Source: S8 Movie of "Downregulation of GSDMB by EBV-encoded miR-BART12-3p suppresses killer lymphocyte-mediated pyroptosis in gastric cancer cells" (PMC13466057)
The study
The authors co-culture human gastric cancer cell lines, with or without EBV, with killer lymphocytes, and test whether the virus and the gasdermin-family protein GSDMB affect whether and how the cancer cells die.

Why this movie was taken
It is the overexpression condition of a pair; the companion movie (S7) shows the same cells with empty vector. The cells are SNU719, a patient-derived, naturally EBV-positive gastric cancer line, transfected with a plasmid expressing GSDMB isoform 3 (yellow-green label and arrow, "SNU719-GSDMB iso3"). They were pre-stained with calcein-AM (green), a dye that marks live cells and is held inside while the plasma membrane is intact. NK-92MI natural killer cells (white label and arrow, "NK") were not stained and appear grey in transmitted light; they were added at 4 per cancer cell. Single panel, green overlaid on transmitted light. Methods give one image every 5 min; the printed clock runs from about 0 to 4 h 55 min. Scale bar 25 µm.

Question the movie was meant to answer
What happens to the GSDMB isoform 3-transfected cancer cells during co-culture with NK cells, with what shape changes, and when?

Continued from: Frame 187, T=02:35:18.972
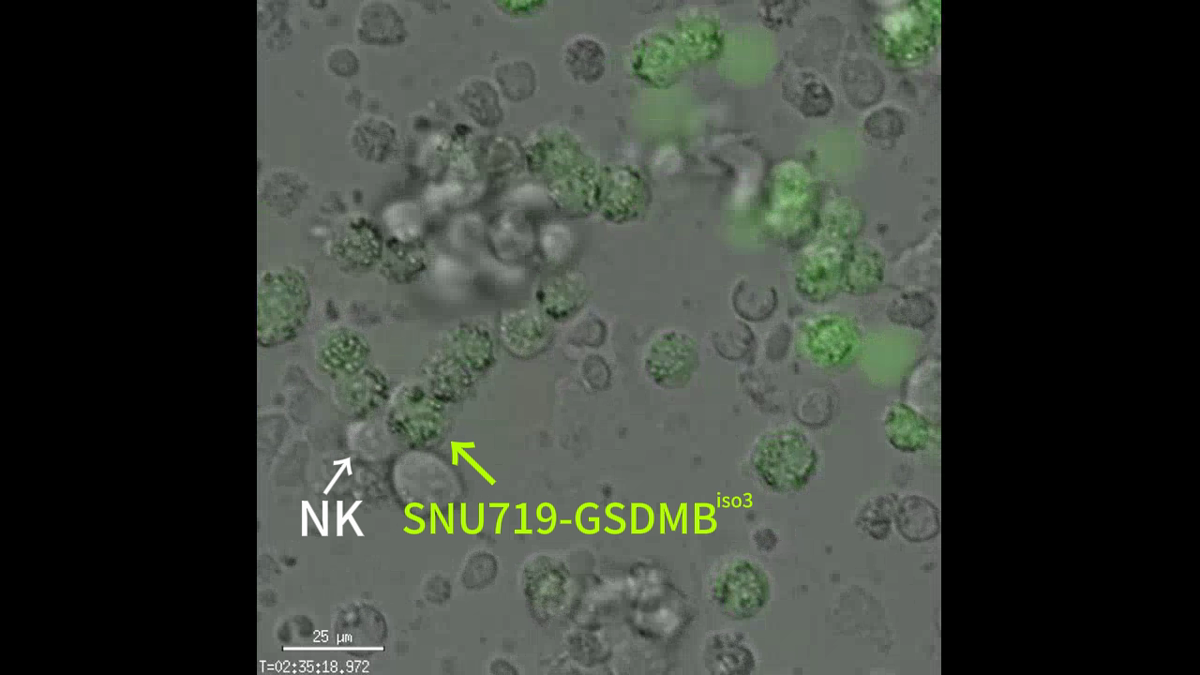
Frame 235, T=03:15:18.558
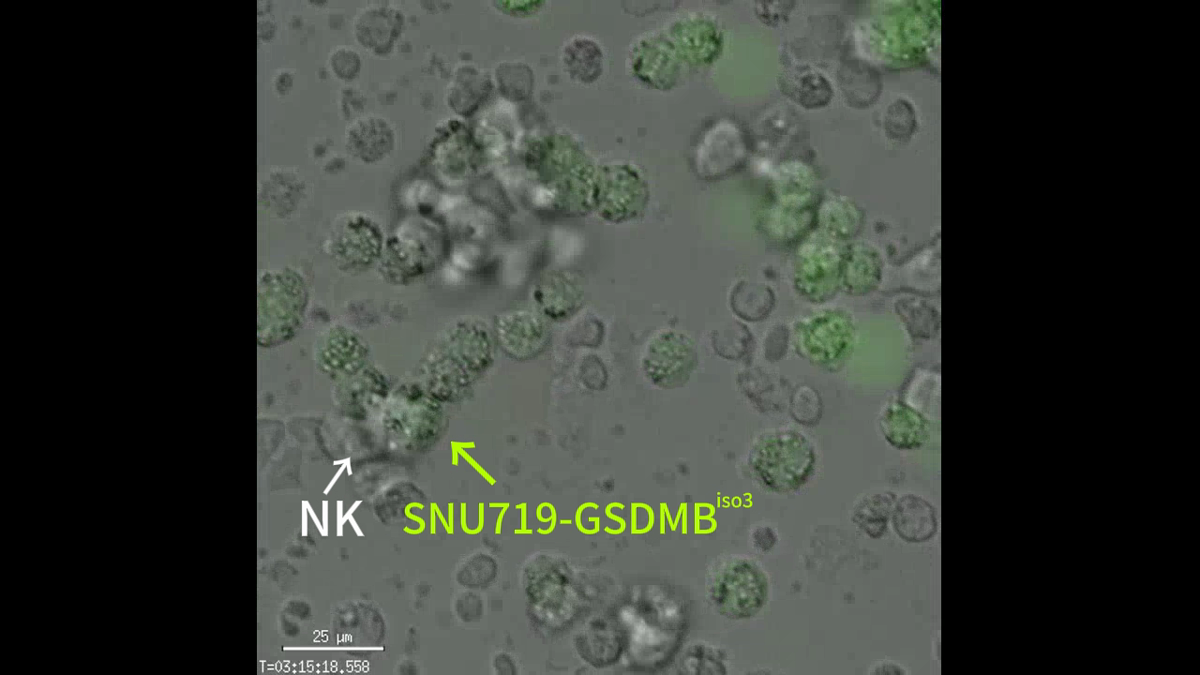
The remaining late responders finish leaking while their emptied neighbours stay as whole speckled bodies, which again favours lysis over apoptotic fragmentation. Of the uppermost pair's two balloons, the lower persists to 160 min and is gone by 165, whereas the other only pales. A balloon above the four-cell group pales over tens of minutes, keeps a faint signal to 180 min and is undetectable by 185. Slow paling followed by loss within one interval therefore recurs, as expected if water dilutes the dye until the swollen membrane fails. The upper cells of the four-cell group also dim. The brightest cell's sphere widens and pales as its body loses calcein, consistent with continued water entry and dilution, probably with some escape.

Unstained cells, probably NK, remain motile and outwardly intact. The labelled one stays against the outside of the cluster. A large one beside the arrowed cell moves onto it by 160 min, and unstained cells still overlap it at 195. Emptied targets can therefore still attract or hold NK cells, so contact now need not mean a new hit.

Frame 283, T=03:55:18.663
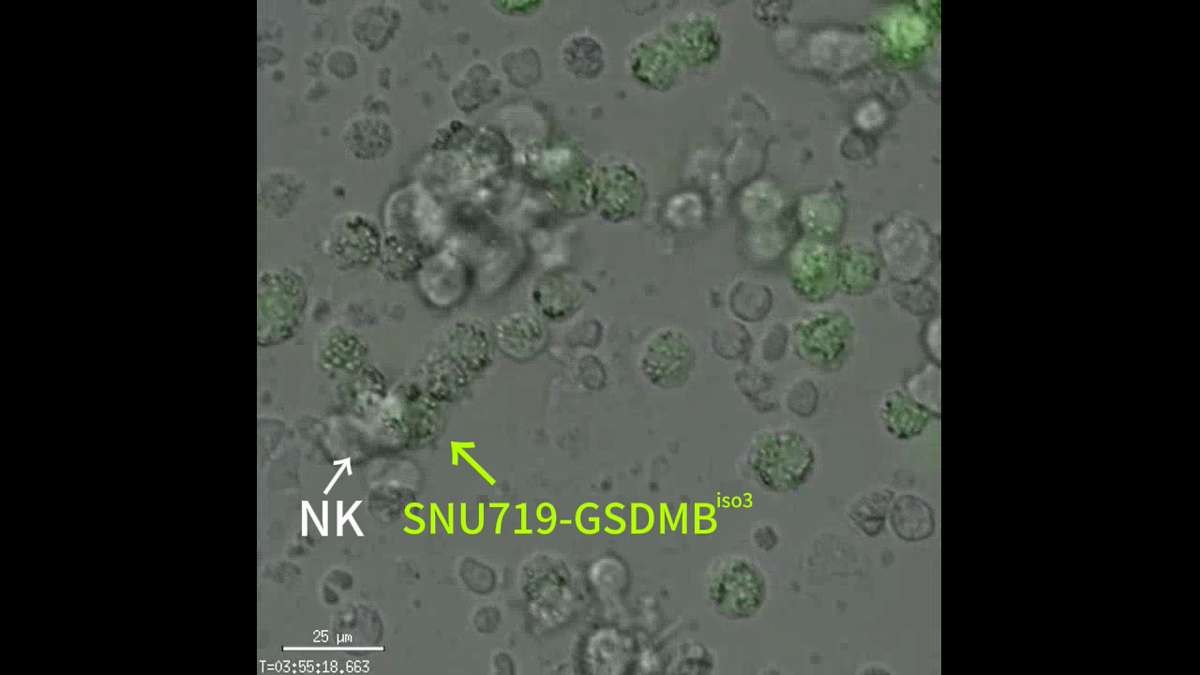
The last clear stained balloons now fail, so most cancer cells have reached the same end point, a speckled, partly emptied body that stays whole. The uppermost pair's pale balloon, and a faint one beside the four-cell group, are gone by 200 min. The brightest cell's sphere persists to 215 min and disappears by 220, as its body becomes dimmer and more granular. That joint, one-interval loss after more than an hour of slow swelling repeats the earlier pattern of gradual water entry followed by rupture or final leakage.

The calcein still in the speckled bodies is probably trapped in organelles or bound to cell contents, so residual signal need not mean survival. The strongest residual signal in this part of the field belongs to the two speckled bodies below the four-cell group, the pair that emptied earlier, perhaps with a group cell overlapping one of them. The group's own visible cells differ: they are smooth, with weak, even dye. Unstained cells, probably NK, spread and reshape against them, and they shift apart without obvious new balloons.

Other unstained cells still churn in the clump and overlap the arrowed remnant, apparently spared the lysis around them.

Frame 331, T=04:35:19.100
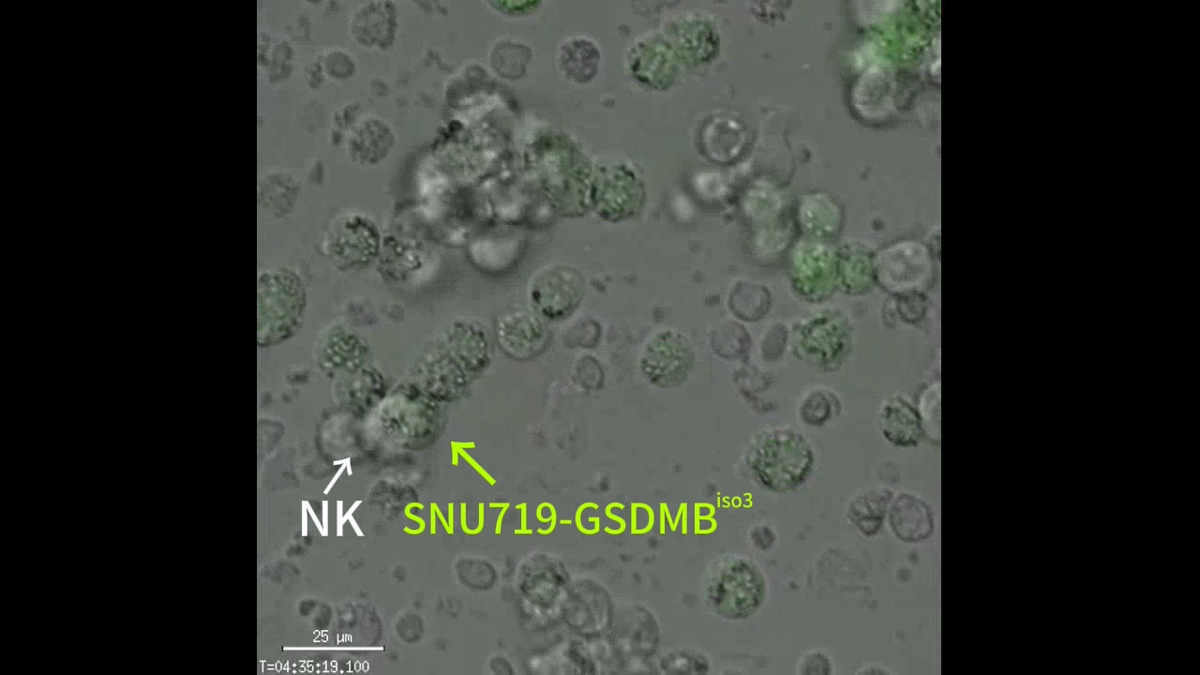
The killing has largely run its course while unstained cells, probably NK, stay active. The speckled cancer-cell bodies scarcely change over 40 min, and no new stained balloon is evident. A ruptured cell has lost its osmotic barrier and cannot keep swelling, so a stable, whole remnant is the expected end state.

Late changes are few. At the upper-right corner, an elongated unstained cell lies against a cancer cell that was already granular and partly emptied. By 4 h 15 min a round one abuts it and the calcein is duller and patchier. A late hit is possible, but overlap and a focus shift could do the same. At the right edge, a long-granular cell pressed by an unstained neighbour dims a little more by 4 h 05 min without ballooning.

A round unstained cell settles against the outer body below the four-cell group. That body was emptied in the first minutes of the assay and keeps only residual dye, so this is another contact with a dead target rather than a failed kill. The group's smooth cells also stay unchanged. The clump extends and retracts lobes, then compacts, and unstained cells still cover the arrowed remnant, so these cells retain motility amid lysed targets.

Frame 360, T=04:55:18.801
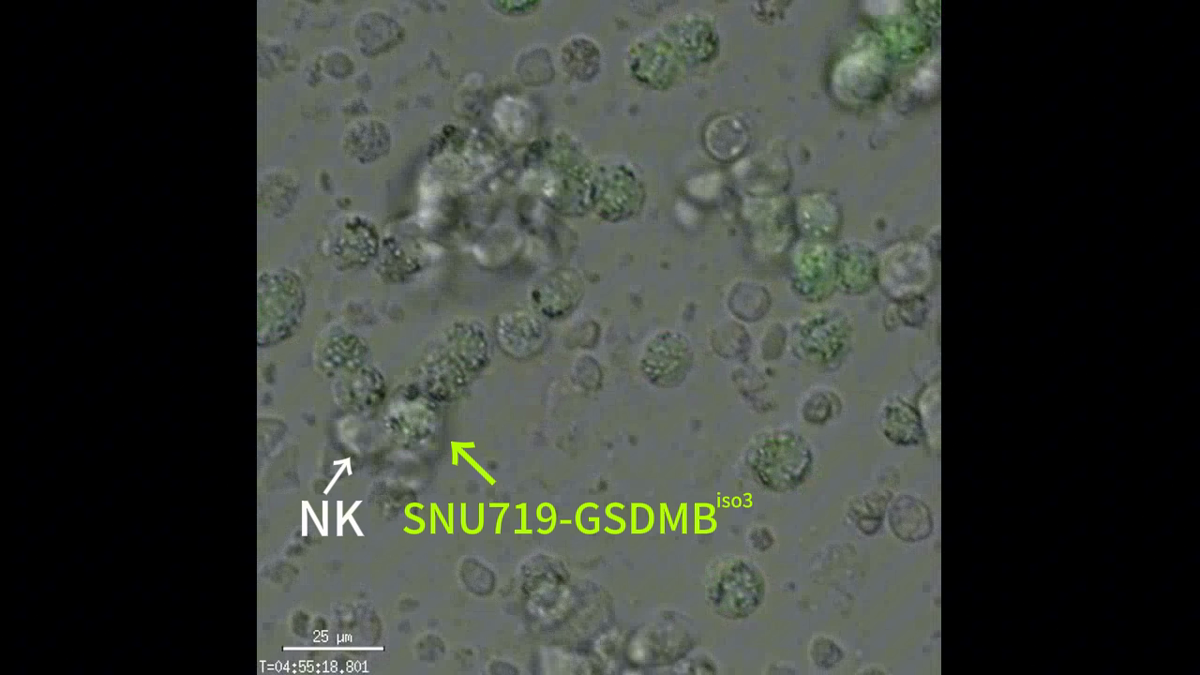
The assay ends with most cancer cells as stable, lysed remnants and the unstained cells, probably NK, still crawling. The speckled bodies keep their outlines and residual calcein over these 20 min; the duller look at the last moment affects the whole picture, so it is not new leakage. The unstained cell at the NK label spreads and then rounds up again, still against the cluster it has touched throughout. Unstained material also still overlaps the arrowed remnant, which stays whole. The clump keeps extending and withdrawing lobes, which needs working actin and energy.

In the upper-right corner, the round body against the granular cancer cell moves further over it and looks faintly stained. It is probably an NK cell overlapping dye-filled cytoplasm, because it has internal detail unlike the smooth balloons. The two speckled bodies below the four-cell group still hold residual dye, and the group's smooth cells keep a weaker, even signal.

Overall, this movie shows asynchronous leakage, ballooning and lysis, mostly within about 220 min, which supports pyroptosis-like death. Assigning it to GSDMB isoform 3 rather than perforin requires the empty-vector comparison and molecular evidence.

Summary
NK-92MI cells dock on SNU719 cancer cells, and in other work their perforin and granzymes can open the target membrane directly or through cleaved GSDMB (isoforms 3 and 4 are the pore-competent forms, PMC10154425). At the start, the cancer cells are rounded and hold bright calcein. Some carry surface knobs by 5 min. Between 10 and 20 min, individual cells dim, become speckled and sometimes swell, including those around the labelled NK cell, and the first balloon buds from a still-bright cell. From about 30 min, many smooth balloons grow, which suggests water entering through pores and lifting membrane off a weakened cortex. They widen and pale for tens of minutes. Most then disappear within one 5-min interval, often with a drop in the cell body: the middle chain cell at 70–75 min, the pair below the four-cell group at 80–85, the arrowed cell at 85–90 and the last clear one at 215–220. The targets remain as whole, speckled remnants. The four-cell group is slow to respond and ends with smooth cells holding weak, even dye. The unstained cells, probably NK, stay motile to 4 h 55 min, clumping and staying on emptied targets.

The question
Most transfected cancer cells lose calcein, and many swell into large balloons that later disappear, leaving whole bodies. Leakage and the first balloon start at about 10–15 min, most balloons grow from 30 min, and most lysis is complete by 220 min. The movie answers the shape and timing clearly: intact cells at 0 min, leakage at 20 min, balloons at 80 min, few left at 195 min and remnants at 4 h 55 min. The empty-vector companion (S7, 2 h 20 min) looks different: cells dim slowly and many bud and break into small granules around NK cells, with no comparable large, pale balloons. S6 shows similar balloons in AGS-EBV cells given isoform 3. This supports a switch from fragmentation towards pyroptosis-like lysis with isoform 3. The mechanism is only partly answered: perforin could contribute, bleaching may add to slow dimming, near-maximal early signal may hide small losses, and plasmid expression and GSDMB cleavage are not shown.

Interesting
1. Targets follow two courses: some empty within five minutes without a stained balloon, while others balloon for tens of minutes and dim visibly only afterwards. Pore number, pore type or membrane repair may differ. The difference is fairly clear; its cause is a guess. Tagged GSDMB, a membrane-impermeant dye, calcium imaging and perforin or granzyme A loss could test it.

2. Contact and response can be well separated. The lowermost isolated cell is pressed by an unstained cell, probably NK, at 5–15 min, is left alone by 20 min and balloons only from about 35–40 min; another target capped from about 15 min empties at 40–45. A delayed response to an early hit is plausible but unproven, since granule release is not seen. Degranulation and granzyme reporters with faster imaging would help.

3. Unstained cells, probably NK, cover emptied targets for long periods and clump around remnants; the labelled one never leaves its cluster. Dead cells may retain ligands that occupy killers, reducing serial killing. The contact is clear, but its cost is speculative. Labelled NK cells with degranulation and death reporters, offered lysed or fresh targets, could test this.

